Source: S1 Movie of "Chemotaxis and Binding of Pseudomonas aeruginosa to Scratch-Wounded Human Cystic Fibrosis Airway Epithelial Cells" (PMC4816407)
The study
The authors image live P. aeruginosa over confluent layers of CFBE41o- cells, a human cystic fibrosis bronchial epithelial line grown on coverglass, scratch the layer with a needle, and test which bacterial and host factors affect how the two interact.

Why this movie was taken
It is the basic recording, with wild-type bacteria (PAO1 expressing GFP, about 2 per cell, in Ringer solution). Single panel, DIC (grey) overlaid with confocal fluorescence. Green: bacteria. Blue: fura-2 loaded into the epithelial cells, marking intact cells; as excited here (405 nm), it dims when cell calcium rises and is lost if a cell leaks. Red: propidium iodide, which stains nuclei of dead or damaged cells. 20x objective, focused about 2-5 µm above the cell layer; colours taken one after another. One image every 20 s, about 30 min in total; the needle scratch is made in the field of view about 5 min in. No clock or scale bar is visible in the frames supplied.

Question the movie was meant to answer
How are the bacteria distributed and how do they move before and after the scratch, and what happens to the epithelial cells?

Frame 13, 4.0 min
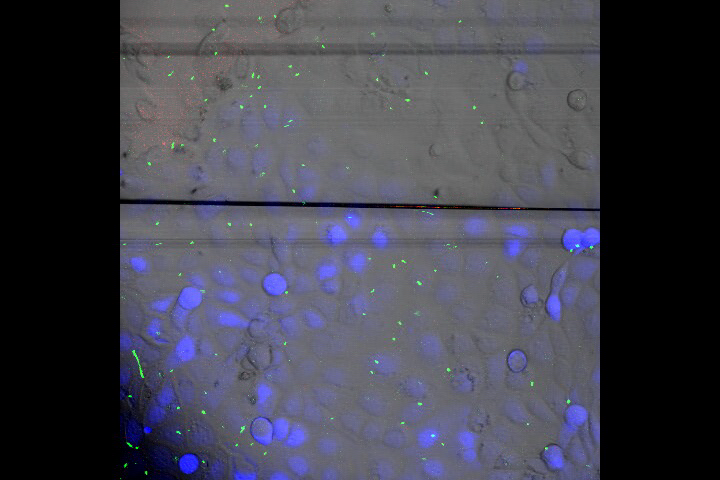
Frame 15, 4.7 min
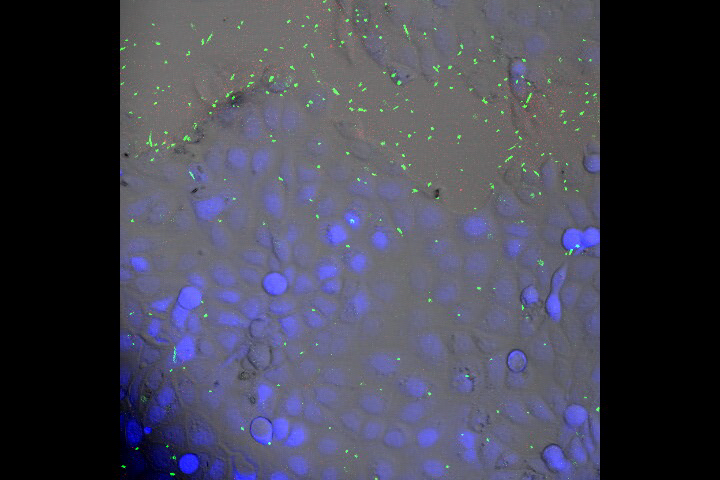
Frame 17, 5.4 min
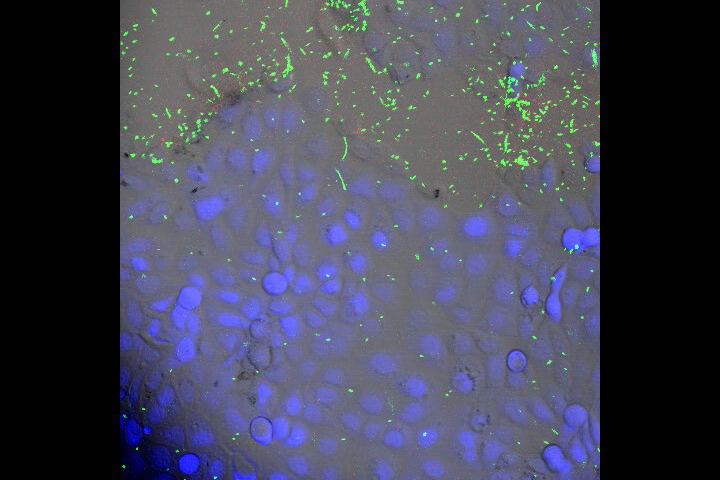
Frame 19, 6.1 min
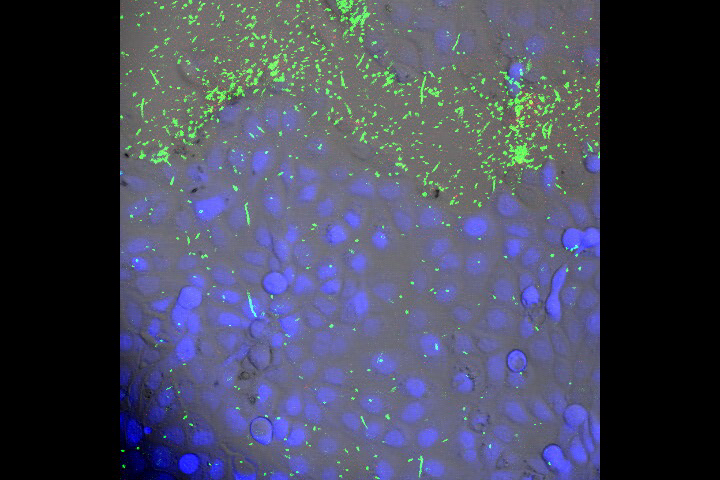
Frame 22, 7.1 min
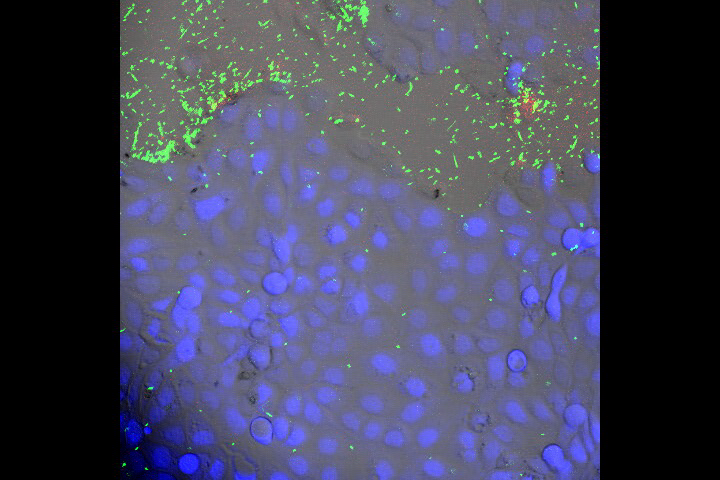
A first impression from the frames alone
Bacteria form a compact, point-centred swarm for about a minute, then it dissolves. Seen: a loose group from about 5.1-5.4 min tightens at 5.7 min, is a dense spiky knot at 6.1 min, has spread by 6.4-6.7 min and is nearly gone by 7.1 min. Its centre is a few cell widths from the large nucleus that later stains with propidium iodide. Faint propidium iodide appears close to the former knot only around 7.4-8.4 min. Inference: one cell or vesicle may have released a short pulse of attractant there, and the swarm may have marked the leak before visible nuclear staining. Fast dissolution argues against firm attachment. Temporary trapping in a sticky thread, or a local eddy, remains possible.

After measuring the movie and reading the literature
Bacteria briefly mob one spot of torn cells
Just after a scratch, swimming bacteria packed onto one spot in the wound for about 80 seconds and mostly left; a faint dead-cell dye haze was already present there and across much of the wound, so this one event gives no evidence that the crowd warned of a leak before the dye did.

When the needle tears the epithelium, bacteria pour into the wound. On the right margin one group converges on a spot, covers 62% of a disc about 16 um across at 6.1 min, and falls to 13% by 7.1 min. This is one knot in one movie. Its position is nearly fixed and it lasts about 80 s at half height. That lifetime is not itself remarkable: three of six other lasting sites hold for only 5-7 frames. What stands out is the fall, 4.5-fold in three frames against 1.2-2.1-fold at all six others. Some enrichment remains, and the 'spiky' appearance has no measurable radial alignment.

The cause is untested. No attractant was imaged and bacteria cannot be followed at 20 s intervals. Weak propidium iodide signal is present at the spot from the first frame after the needle pass, one or two frames before the crowd. It is above gap controls for three frames, then not; much of it may be wound-wide haze. It does contradict the first reader's statement that dye appeared only at 7.4-8.4 min, so this knot offers no evidence of an early warning. A brief local leak drawing bacteria by chemotaxis is the best inference; temporary trapping on debris is the main rival, and overlap measurements do not decide between them.

Elsewhere, S3 shows bacteria crowding individual damaged cells; S5 and S9 show looser gatherings, and no matching 80 s knot was found in these three wild-type movies. Mutant movies look free of foci, but I viewed only six post-scratch frames of one and one of the other.

The paper already reports transient swarming near PI-positive cells, attributed to amino-acid leakage and equilibration. Fig 1A shows this movie, though its trace is from the left margin. H. pylori gathering at laser-damaged stomach cells is a related result.

Could crowding ever precede the dye? Across 11 hand-chosen sites, bacteria crossed threshold first at four and dye first at seven. Two of the four may only reflect general influx, and a third has weak dye. The strong case is one S3 cell: bacteria gather on its torn rim from frame 15 while lasting PI there starts at frame 45. Yet the rim was briefly red at frame 7, at the nucleus the dye crossed first, and bacteria may themselves have opened the cell. Fig 2D contains this cell but measures another. A timed single-cell injury with a cytosolic leak dye would decide it.

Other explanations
(1) Temporary trapping on debris, about 0.2. For: residual 2.5-6.4x enrichment, overlap of .53 at 17->18 and .30 over two frames from 19. Against: it falls 4.5x in 3 frames, unlike all 6 other lasting sites. (2) Eddy or drifting debris, about 0.07. Against: near-fixed centre. No flow marker; the few mutant frames are a weak control. (3) Focus or display effect, about 0.05. Against: other sites do not fall in step, frames 19-22: PI cell .27 to .21, left clump .17 to .29. Saturation makes peak density a lower bound. (4) Chance density peak, about 0.03. Against: same place is the right-margin maximum for 7 frames. (5) For the S3 late cell only: bacteria caused the later permeability. Not excluded; no T3SS or cell-free control was opened. Fura-2 loss before their arrival favours earlier damage, but calcium rise or displacement could also lower blue.

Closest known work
Nearest, opened: PMC4816407, the source: same organism, movie and transient amino-acid-guided swarming to damaged cells. Left as new: only the lifetime and steep fall of one spot (n=1), and per-site order of bacteria and PI. Its refs 26 (killed macrophages) and 27 (Salmonella, damaged cells) were not opened. PMC4102597 (passages opened): H. pylori gather within 5 min at laser-damaged gastric cells, needing cheY for preference; different species, in vivo, and no brief dissolving knot in the passages read. PMC12423644 (passages opened): theory of bacterial response to decaying attractant pulses. PMC6234866 (abstract only): P. aeruginosa chemotaxis to histamine. Nine searches of open titles and abstracts found nothing on bacteria marking a leaking host cell ahead of PI; that is a limited search.

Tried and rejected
Radial streaming: null, n=32. Turnover by pixel overlap: inconclusive, mixed signs. Unusual lifetime: rejected as a distinguishing feature, since 3 of 6 other lasting sites have 5-7 frames; only the steep fall stands out. Early warning at the knot: not supported. Strong local PI source at the knot: not established against haze. Instant burst: disfavoured by an estimate with assumed D. Colour thresholds fail on greyscale S5, S9, S10; brightness remeasurement of S5 and S9 gave only loose or shifting maxima (S5 best 16 objects in r25, one frame) and includes fixed objects. First S3 timing script returned nothing, repeated in a check.

